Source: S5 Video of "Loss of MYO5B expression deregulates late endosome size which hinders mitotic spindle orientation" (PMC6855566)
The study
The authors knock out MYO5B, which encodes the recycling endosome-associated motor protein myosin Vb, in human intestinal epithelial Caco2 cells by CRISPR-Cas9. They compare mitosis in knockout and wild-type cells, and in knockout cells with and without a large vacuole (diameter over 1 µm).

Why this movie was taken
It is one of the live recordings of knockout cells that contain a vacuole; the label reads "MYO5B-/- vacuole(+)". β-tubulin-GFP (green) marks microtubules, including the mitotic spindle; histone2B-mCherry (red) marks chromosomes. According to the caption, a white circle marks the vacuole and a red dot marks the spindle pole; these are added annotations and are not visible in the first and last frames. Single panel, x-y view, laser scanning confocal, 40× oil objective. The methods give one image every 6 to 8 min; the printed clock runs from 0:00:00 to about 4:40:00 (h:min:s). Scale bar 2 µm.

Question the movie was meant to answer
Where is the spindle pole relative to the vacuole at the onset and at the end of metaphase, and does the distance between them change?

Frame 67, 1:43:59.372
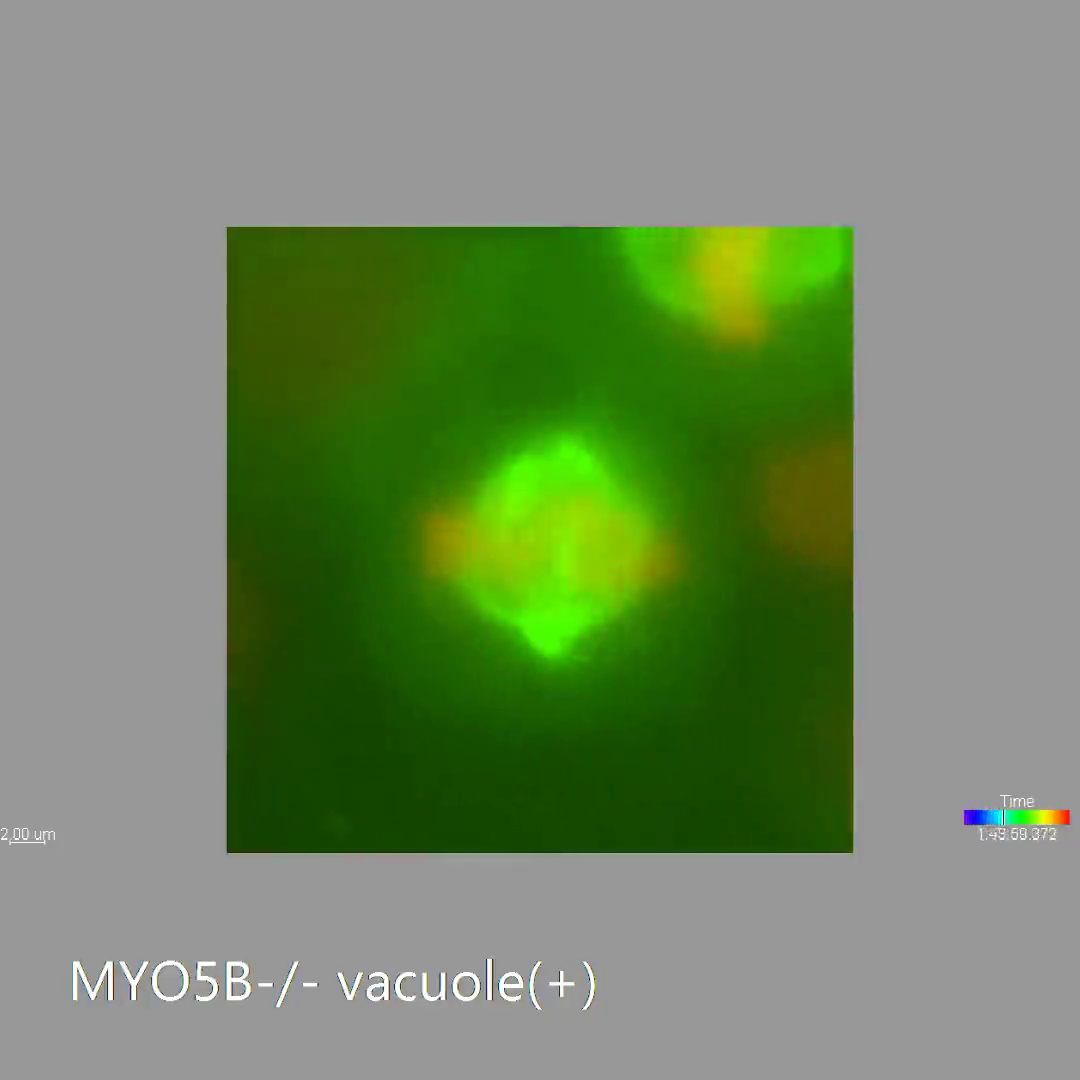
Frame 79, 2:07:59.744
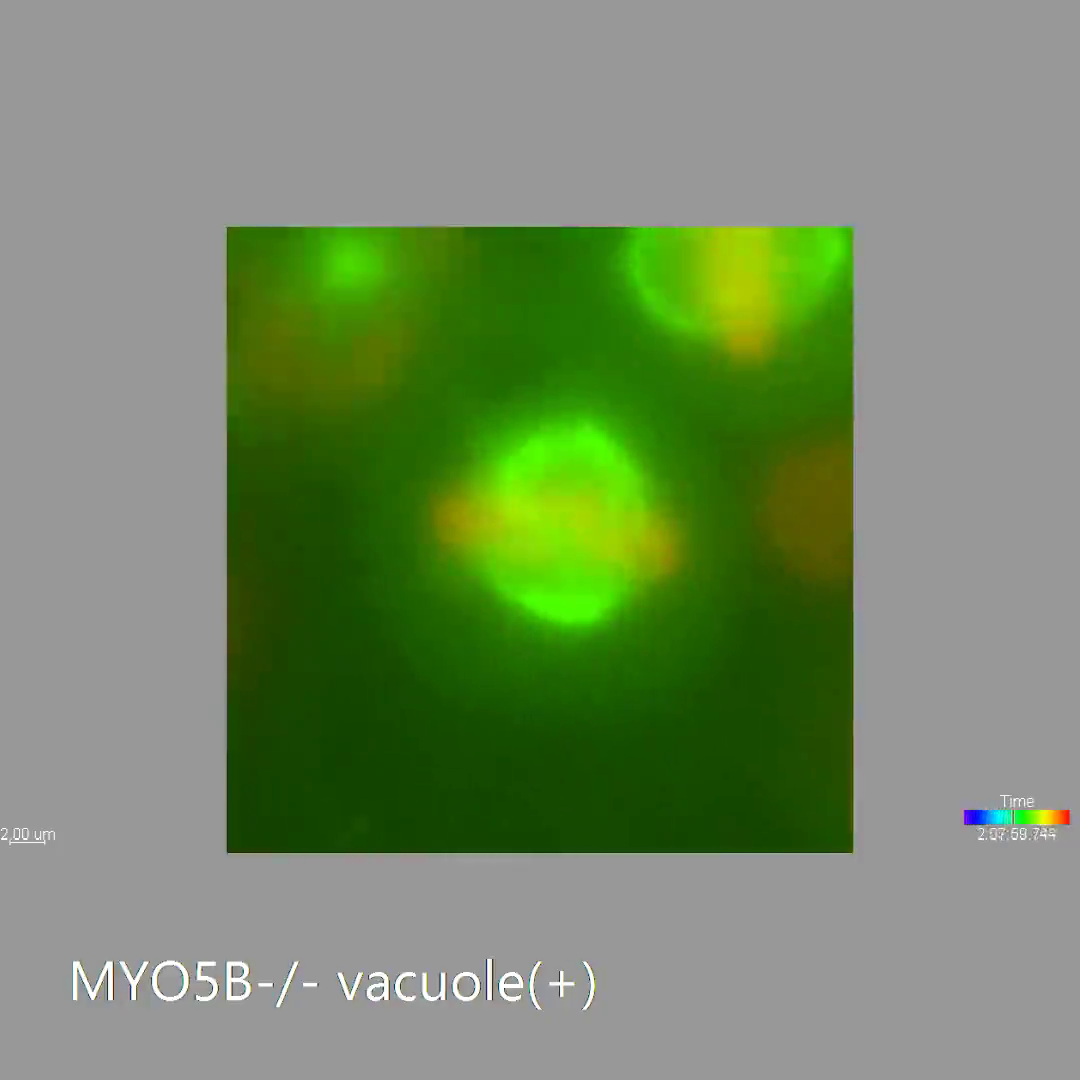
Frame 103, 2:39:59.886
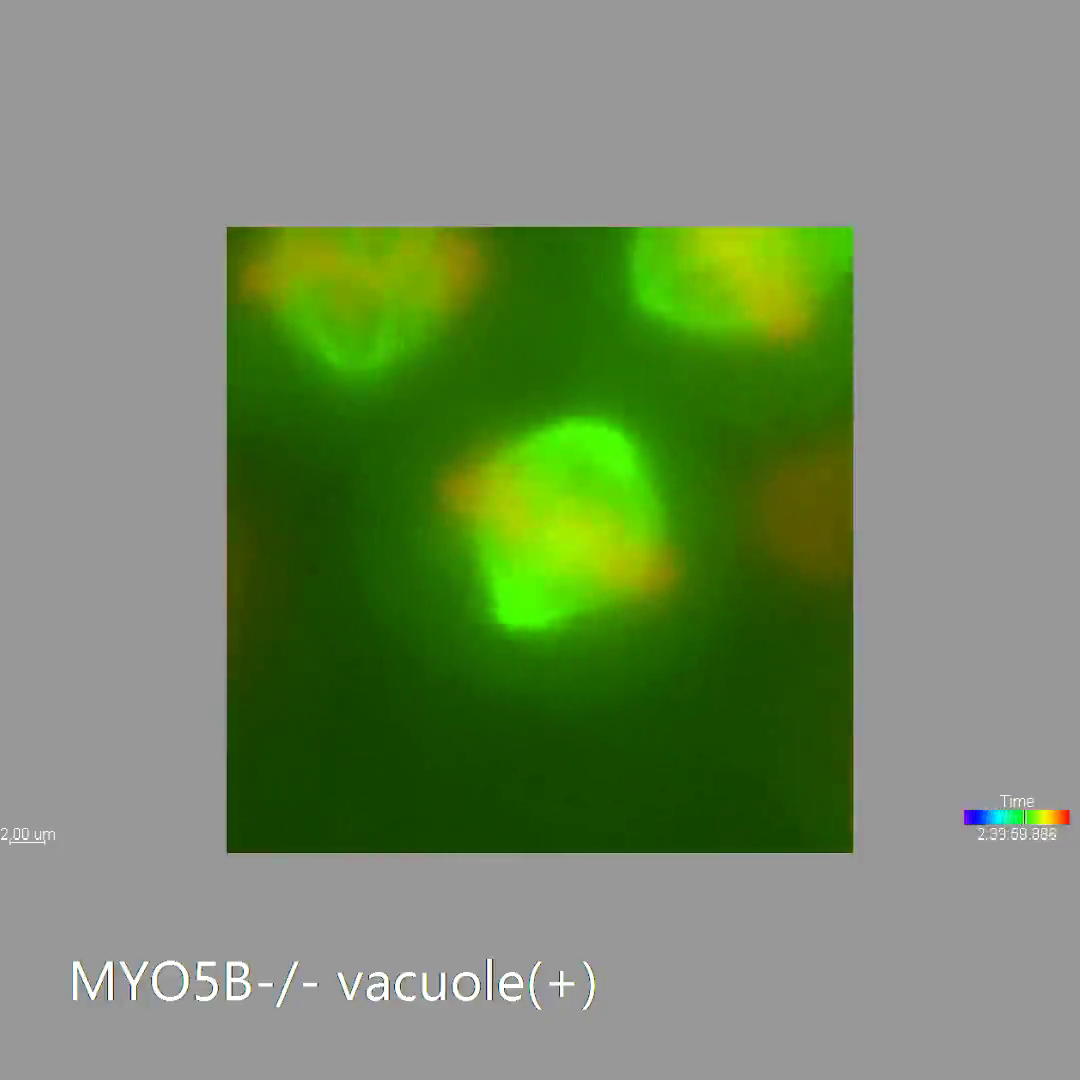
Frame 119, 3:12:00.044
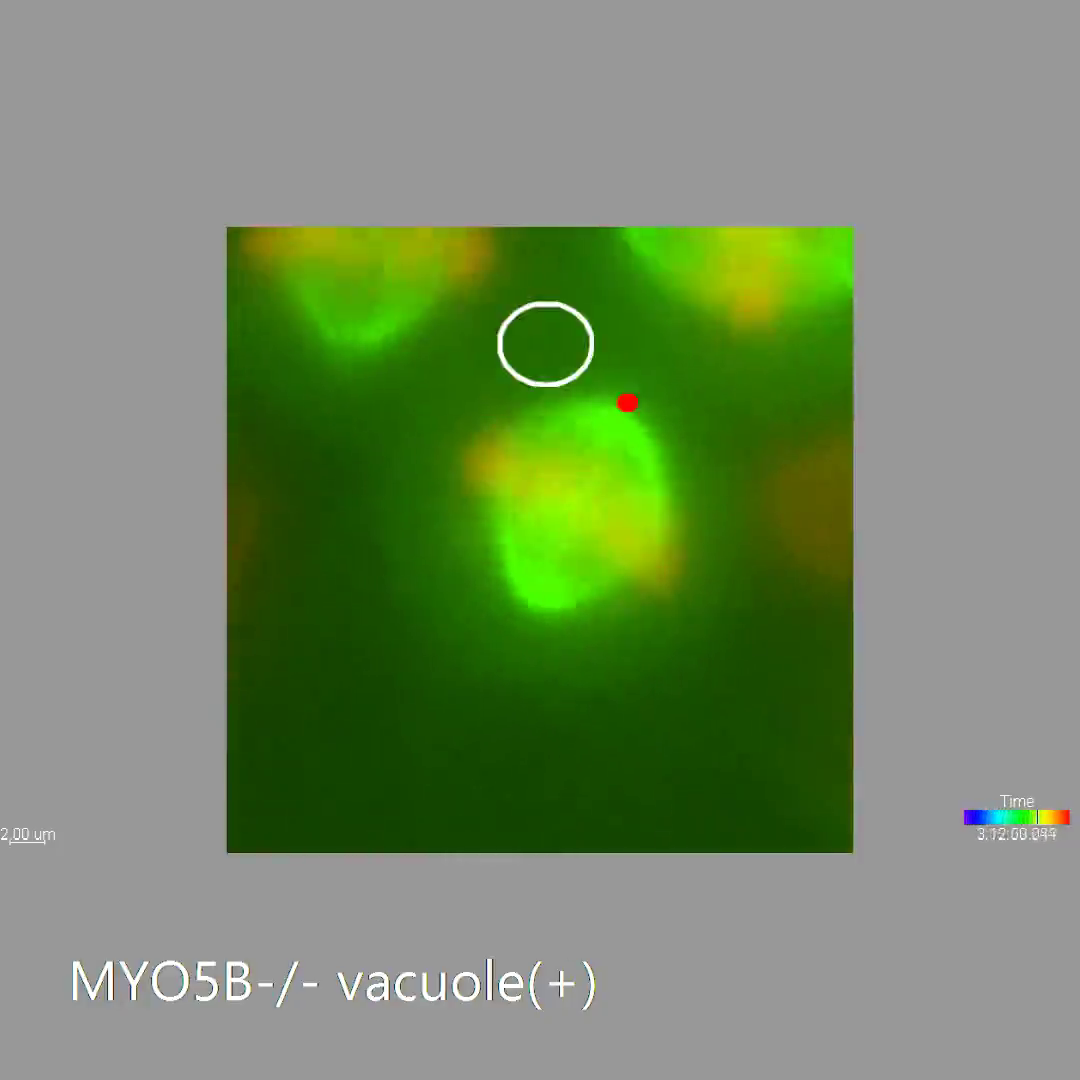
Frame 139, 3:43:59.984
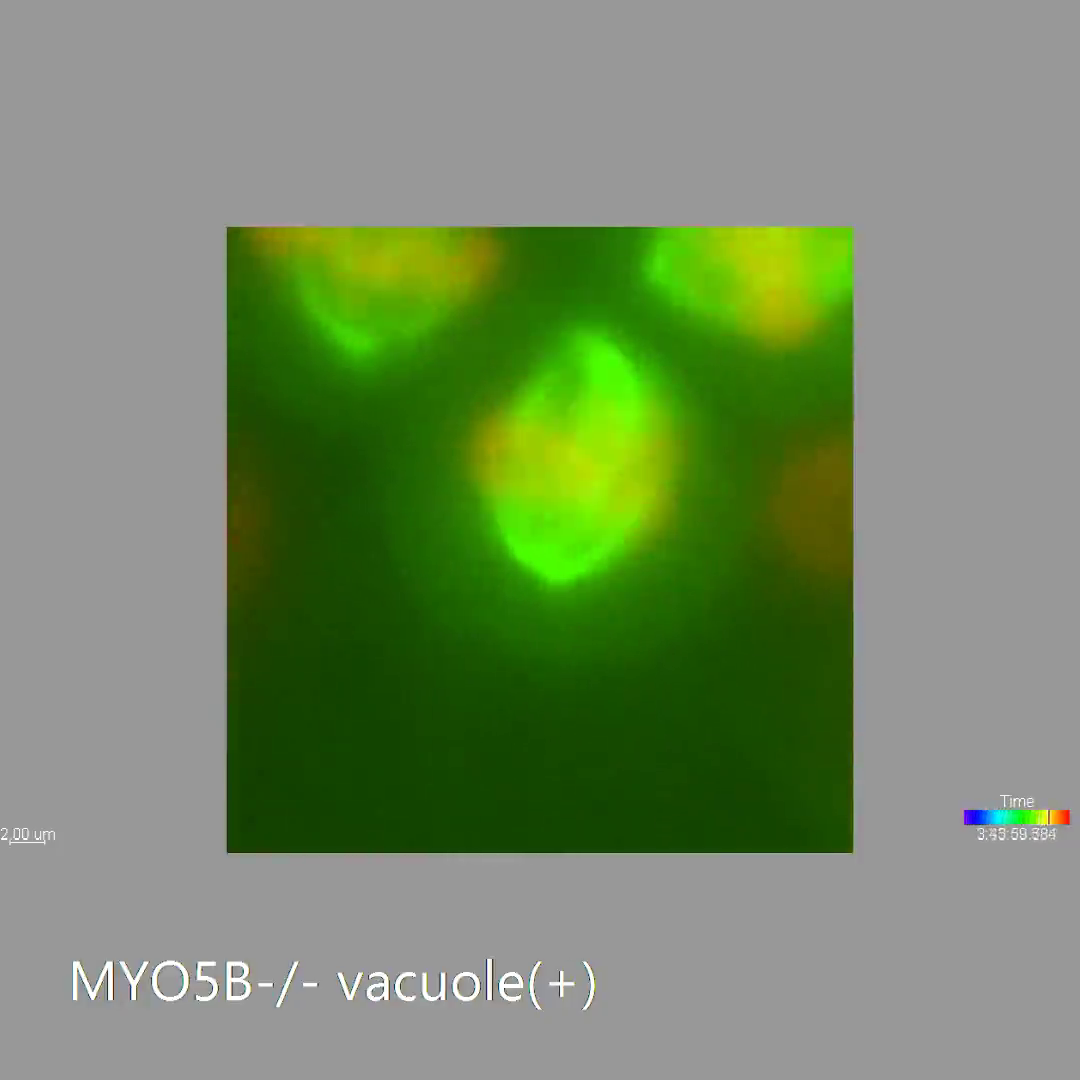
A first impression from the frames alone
The spindle drifts about 5 µm toward the vacuole side during metaphase and is not held away from it. The notes describe small separate shifts near 2:08 and 3:44. Taken together, the plate centre moves in nearly one direction from 1:20 to 3:44, by my estimate 5 µm or more, toward and partly into the region where the tubulin-poor patch lay. The non-mitotic nucleus beside the cell hardly moves over this period, so stage drift is unlikely. The dim cytoplasmic halo seems to move with the spindle, so the whole rounded cell body may be shifting. A rigid vacuole acting as an obstacle would predict the opposite. Possible explanations (inference) are cortical pulling biased to the vacuole side, a vacuole that shrinks or yields, or a push on the cell from its other side.

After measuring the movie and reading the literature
Dividing cell shifts; its vacuole mark shifts too
In one cell with a very long metaphase the spindle really moves about 5 µm, but the marked vacuole ahead of it moves about as far over most of that time, so the spindle is probably carried by the whole rounded cell and is not clearly closing in on the vacuole.

The needed test, a membrane outline in 3D, cannot be run on these files, and the vacuole could not be tracked from the pixels of this movie. What follows concerns one cell and leans on the authors' own vacuole marks.

The first reader saw the metaphase spindle of a vacuole-containing MYO5B knockout cell travel about 5 µm toward the vacuole and took this as evidence that the vacuole does not hold it away.

The travel is seen. Using one frame per time point, the chromosome plate moves 96 px between frames 51 and 141, 4.5-5.5 µm depending on the scale bar. It is more directional than a random walk with the same steps (p = 0.0035), with a pause midway. A flanking nucleus moves less than 10 px, although the neighbouring plates rise 12-17 px.

The vacuole mark shifts as well, by (16,-42) px while the plate moves (33,-48). Centre distance is 156-167 px early and 163 px at frame 121; it reads 149 px at frame 131, where the static circle may be out of date. Fig 4C, apparently this cell, gives 7.8 and 7.9 µm by my estimate, with an intact vacuole still ahead of the spindle in bright field. The halo shifts 81 of 96 px, but its stepwise correlation with the plate is only 0.59 and it may be partly glow. I favour movement of the rounded cell as a body, at 0.65. Its cause is untested.

In the one other movie where the vacuole can be followed, S6, vacuole and plate move about 100 and 90 px with start and end separations of 115 and 119 px, but the gap widened to 146 px in between, so the coupling is loose. In S3, without a vacuole, the plate moves 0.10 of its length in nine intervals, against 0.12 here, in a field that itself moves.

The paper's distance d increases in this cell because the pole swings sideways, from about 0 to 55 px from the rim. That agrees with the paper's rotation account; the movie neither contradicts nor strengthens physical hindrance.

One point stays open. In the last 16-24 minutes the spindle moves 26 px more and at anaphase covers the vacuole's last marked place. The vacuole is not visible then.

Whole-cell shifts (PMC4696517) and spindle motion (PMC5839792) in epithelial mitosis are known. The finding is largely ordinary; its use is a caution to subtract translation before reading spindle-vacuole geometry.

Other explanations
(1) Spindle moves inside a stationary cell toward a fixed or yielding vacuole (cortical pulling). FOR: 18 px closing if frame 51 is compared with 131; pole enters the last marked circle at the end; plate-halo offset grows. AGAINST: vacuole mark moves 45 px; frames 61 and 121 give 157 and 163 px; Fig 4C vacuole is not smaller at the end. About 0.15 for the whole shift; about 0.4 as a contributor after frame 131.
(2) Spindle pushes the vacuole ahead of it inside the cell. FOR: constant spacing is also predicted by pushing. AGAINST: halo moves too; in S6 the vacuole trails the spindle, which pushing does not explain (1 cell). About 0.12.
(3) Stage drift. AGAINST: flanking nucleus <10 px. <0.02; a small regional shift shared with neighbours (12-17 px) remains possible.
(4) Tilt or focus change. AGAINST: plate length 247 to 235 px up to frame 135. FOR: 211 px at frame 141, so the last step may include tilt. About 0.06.

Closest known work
Nearest opened: PMC4696517 (opened in passages): mitotic MDCK cells deform neighbours and can move as whole cells out of confinement; same idea of a whole-cell shift in epithelial mitosis, different in being vertical escape between pillars, no vacuole. PMC5839792 (opened in passages): Xenopus epithelial metaphase spindles rotate slowly, then oscillate to and from the cortex and centre; different in being motion inside the cell; it cites Larson and Bement 2017, not opened. PMC6855566 (source, opened in passages): rotation and rising d, not translation. PMC7075903 (search abstract only): cell displacements in confluent monolayers. Left as new: only that in this cell the vacuole-to-plate spacing stays roughly constant while both shift; a detail, not a new phenomenon. Searches for vacuoles or inclusions displacing spindles gave no match other than the source.

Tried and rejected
Automatic tracking of the dark vacuole patch in the main movie failed: minima ran to the window edge and contrast is lost after about frame 77. The same kind of measurement did find the visible vacuole in S6. Radial profile to separate spindle glow from cell edge was indecisive. Automatic circle finding failed where text or the panel edge was included and was redone. A vacuole-specific speed was not supported by S3 over equal time, but S3 is a weak control because its field moves. 'Rigid co-movement' was rejected: S6 separation varies by 27%.

